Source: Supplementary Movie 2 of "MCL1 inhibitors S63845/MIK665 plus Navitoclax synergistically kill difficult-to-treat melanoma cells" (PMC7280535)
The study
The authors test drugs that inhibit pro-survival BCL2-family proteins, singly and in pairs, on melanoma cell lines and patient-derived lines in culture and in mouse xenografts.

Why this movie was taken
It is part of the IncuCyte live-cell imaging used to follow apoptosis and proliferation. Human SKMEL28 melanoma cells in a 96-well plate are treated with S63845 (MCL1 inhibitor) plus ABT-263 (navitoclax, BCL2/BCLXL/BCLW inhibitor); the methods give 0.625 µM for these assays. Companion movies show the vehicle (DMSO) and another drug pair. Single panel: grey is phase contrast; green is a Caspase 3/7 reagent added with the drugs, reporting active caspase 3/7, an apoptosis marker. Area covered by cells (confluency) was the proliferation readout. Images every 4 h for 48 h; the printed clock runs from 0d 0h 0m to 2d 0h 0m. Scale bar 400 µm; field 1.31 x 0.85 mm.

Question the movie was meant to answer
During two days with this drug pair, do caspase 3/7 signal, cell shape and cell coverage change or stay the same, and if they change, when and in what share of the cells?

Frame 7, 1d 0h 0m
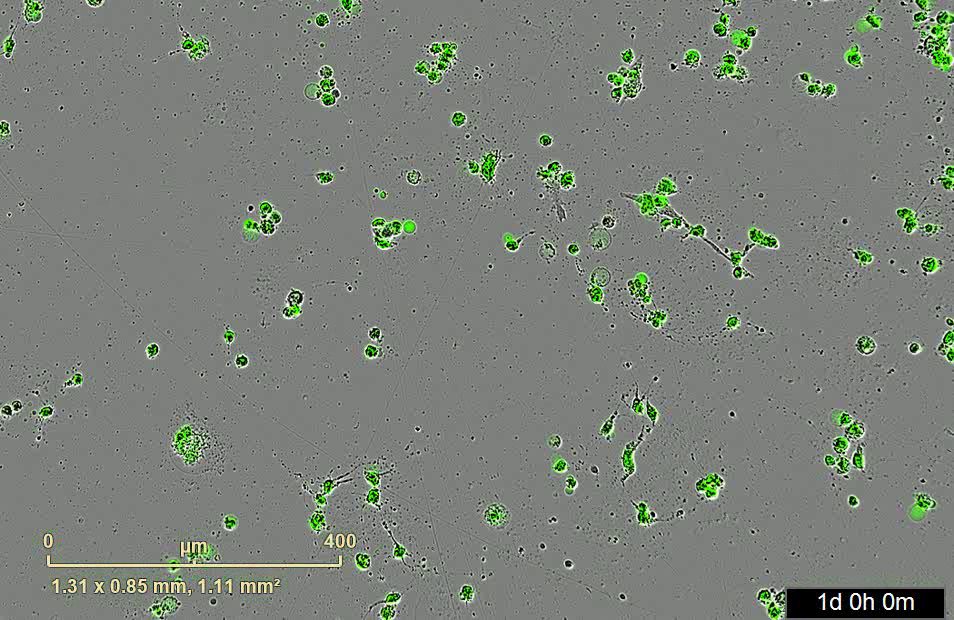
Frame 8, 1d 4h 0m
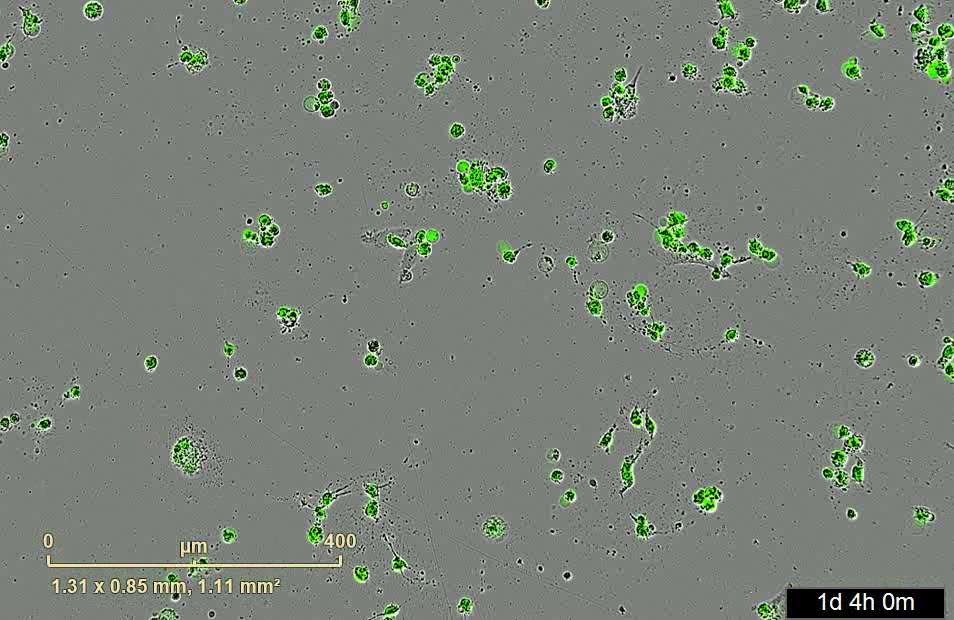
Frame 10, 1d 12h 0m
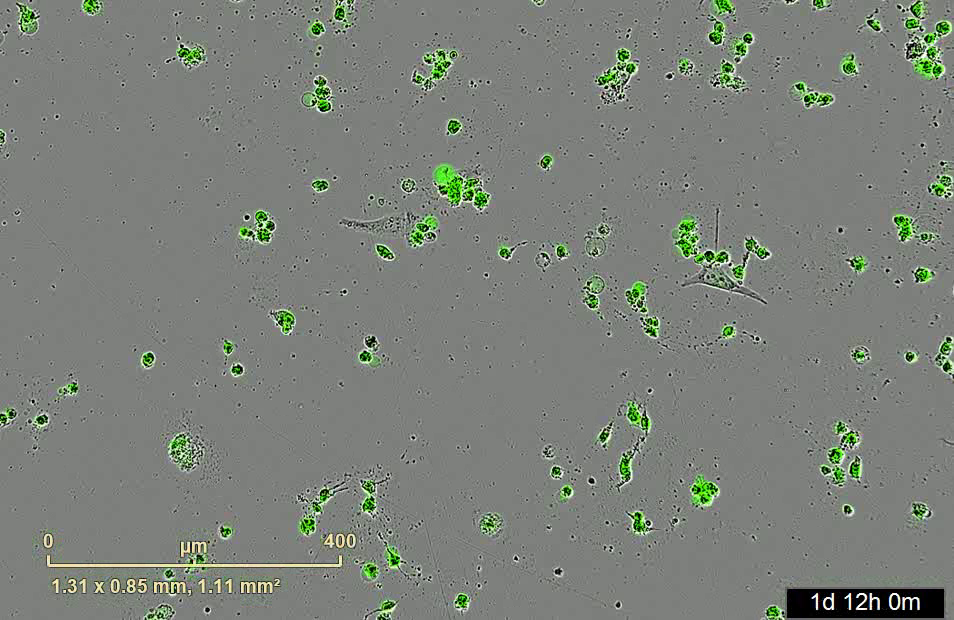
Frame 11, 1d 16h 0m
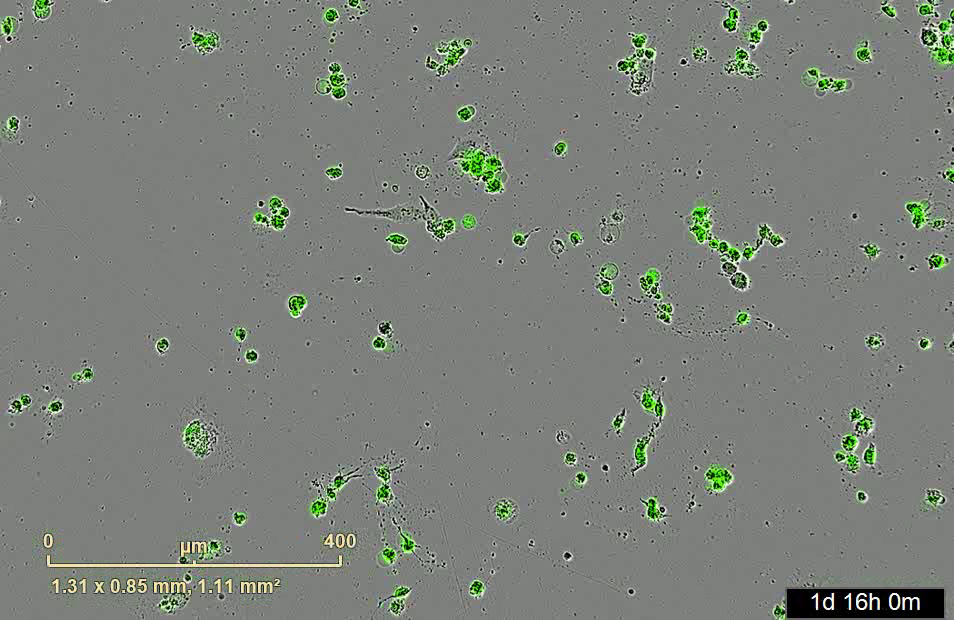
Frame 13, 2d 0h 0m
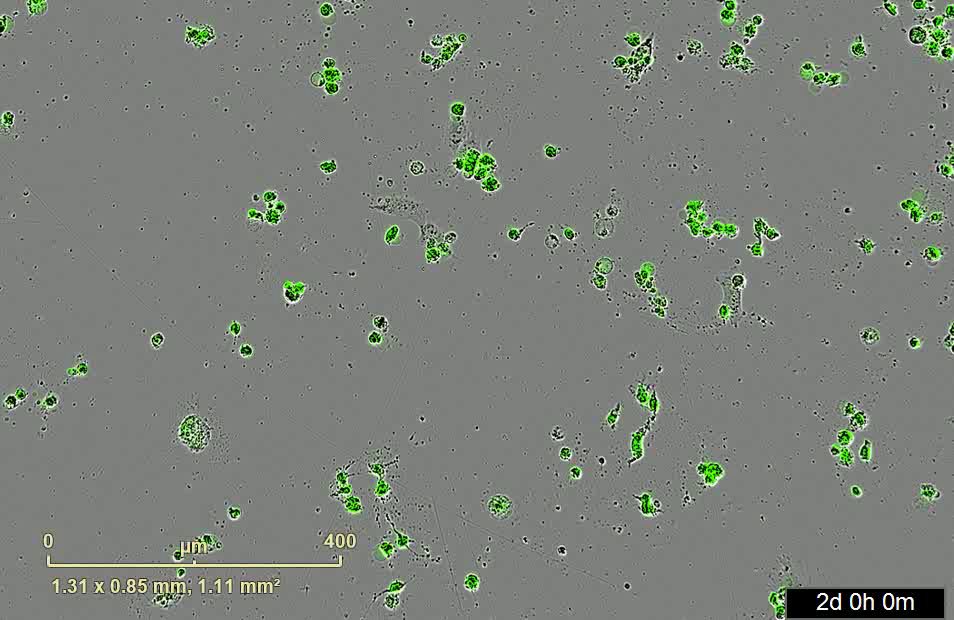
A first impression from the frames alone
Every recognisable late survivor is attached to caspase-positive corpses. Seen: from 20 h on, each probable living cell lies beneath, beside or between labelled corpses, while the large bare areas contain no isolated spread cell. Inference: this may be simple, since motile cells collect sticky corpses and clusters mark where cell density was high. Other options are that corpses take up drug, that dying cells release survival signals, or that survivors engulf dead neighbours. Known: apoptotic cells can release factors that support neighbours, and non-professional phagocytes can engulf corpses. Only about three or four cells are involved, so chance is possible.

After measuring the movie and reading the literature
Some surviving melanoma cells drag dead neighbours
In one film of melanoma cells killed by two drugs, all four late survivors were beside dead cells at most times and at least two visibly dragged them, but one moved off and a second film held survivors away from corpses, so contact is common, not universal, and why it happens is untested.

The tests that would decide this were not available: corpse removal or addition, many wells, and a null based on starting cell density. My attempt at the last failed, and the call limit is used up. What follows is what is seen, then what is inferred.

Seen. After nearly all SKMEL28 cells round up, 4 late mobile or spread cells remain in Movie 2. In 27 of 28 markings of these 4 cells from 20 h, the centre lies within 30 µm of caspase-green, where chance gives 30-35%. Markings repeat the same cells, so the per-frame p values of 0.001-0.04 are one observation. Uniform placement is also a lenient null, since corpses lie in groups.

'Every' is wrong. One of the 4 cells is spread and clear of labelled corpses at 44 h, and at 48 h touches a body that had stood alone; its identity through rounding is inferred. Movie 3, with another drug pair, is weaker: 20 of 32 markings within 30 µm, and p above 0.05 in 6 of 8 frames. A pair there is clear of labelled corpses at 40-44 h. MB4667 movies were untestable in the frames viewed.

Corpses beside survivors change more than distant ones: 35 of 40 steps against 46 of 310 in Movie 2, and 21 of 27 against 40 of 358 in Movie 3. The score counts movement or a lost match, so overlap by a live cell could inflate it. Displacement near Movie 2 survivors was only about 3 µm in the last two steps. Marking of hidden survivors partly relied on moving clusters, which is circular. By eye, dragging is clear in 2 of 4 Movie 2 cells.

Inferred. Motile cells in crowded areas meet corpses, shift them and sometimes leave (about 65%). Sticking, pushing and uptake are not separated. Inclusions fit uptake, and melanoma lines engulf dead cells, but one plane cannot show it. A contact-dependent survival benefit is untested and has no positive support here; the known BH3-mimetic neighbour signal is soluble.

The source passages and Fig. 3, which shows this experiment, give well averages only. Nearest opened paper is PMC10453162, on engulfment in melanoma lines; what is left as new is small, namely dragging by 2 of 4 drug survivors. My searches found no report of exactly this, a limited search.

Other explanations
1. Uptake of corpses (about 30% that some occurs; not exclusive). For: round inclusions in Movie 3 cells; melanoma lines engulf dead cells. Against: one phase plane cannot tell inside from on top; most corpses stay outside. Untested.
2. Corpses or dying cells promote survival (about 7%). For: FGF2-mediated protection mainly in HeLa. Against: that signal is soluble, so needs no contact; 3 cells are seen clear of corpses. Past contact could still matter. Untested.
3. Corpses lower the local drug dose (about 3%). No isolated-cell comparison; untested.
4. Chance or starting crowding alone, without dragging (about 20%). For: 4 cells; Movie 3 p is 0.02-0.16 and above 0.05 in 6 of 8 frames; uniform placement is too easy a null. Against: Movie 2 p 0.001-0.04, and visible shifting of corpses.
5. Detection bias: flat cells are easier to notice beside moving bright corpses, and some marked cells may be dying. Contributes by an unknown amount; isolated spread cells were easily seen early.

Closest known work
Nearest opened: PMC10453162 (passages): melanoma lines engulf dead cells of their own line, 2.2-13.0% cell-in-cell when adherent. Same: melanoma, live-dead contact. Differs: heat-killed cells, fixed counts of complete engulfment. Left as new: only that 2 of 4 drug survivors visibly shift corpses and that contact can end.
PMC8590049 (passages): BH3-mimetic-stressed cells release FGF2, raising BCL-2 and MCL-1 in recipients and protecting them from venetoclax + S63845. Differs: soluble supernatant, HeLa mostly; the contact effect is not tested here.
PMC9632905 (abstract only, not opened): senescent chemotherapy-surviving tumour cells engulf others.
PMC6695441 (abstract only, not opened): phagocytosis by 21 of 21 normal tissue lines.

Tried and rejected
Starting-density null failed: the frame 1 mask merged cells and gave an impossible 699, so its 98% contact figure was discarded. From the same call, 58% of 93 late corpse centres in Movie 2 and 55% of 105 in Movie 3 have another within 35 µm; this rough sign of crowding weakens the uniform null, and peak detection may split corpses. Frame 1 green mask is unusable. Pooling frames for significance was rejected because cells recur. Inclusions were not taken as proof of engulfment. A claim that most crowded cells died was dropped because it was not counted.

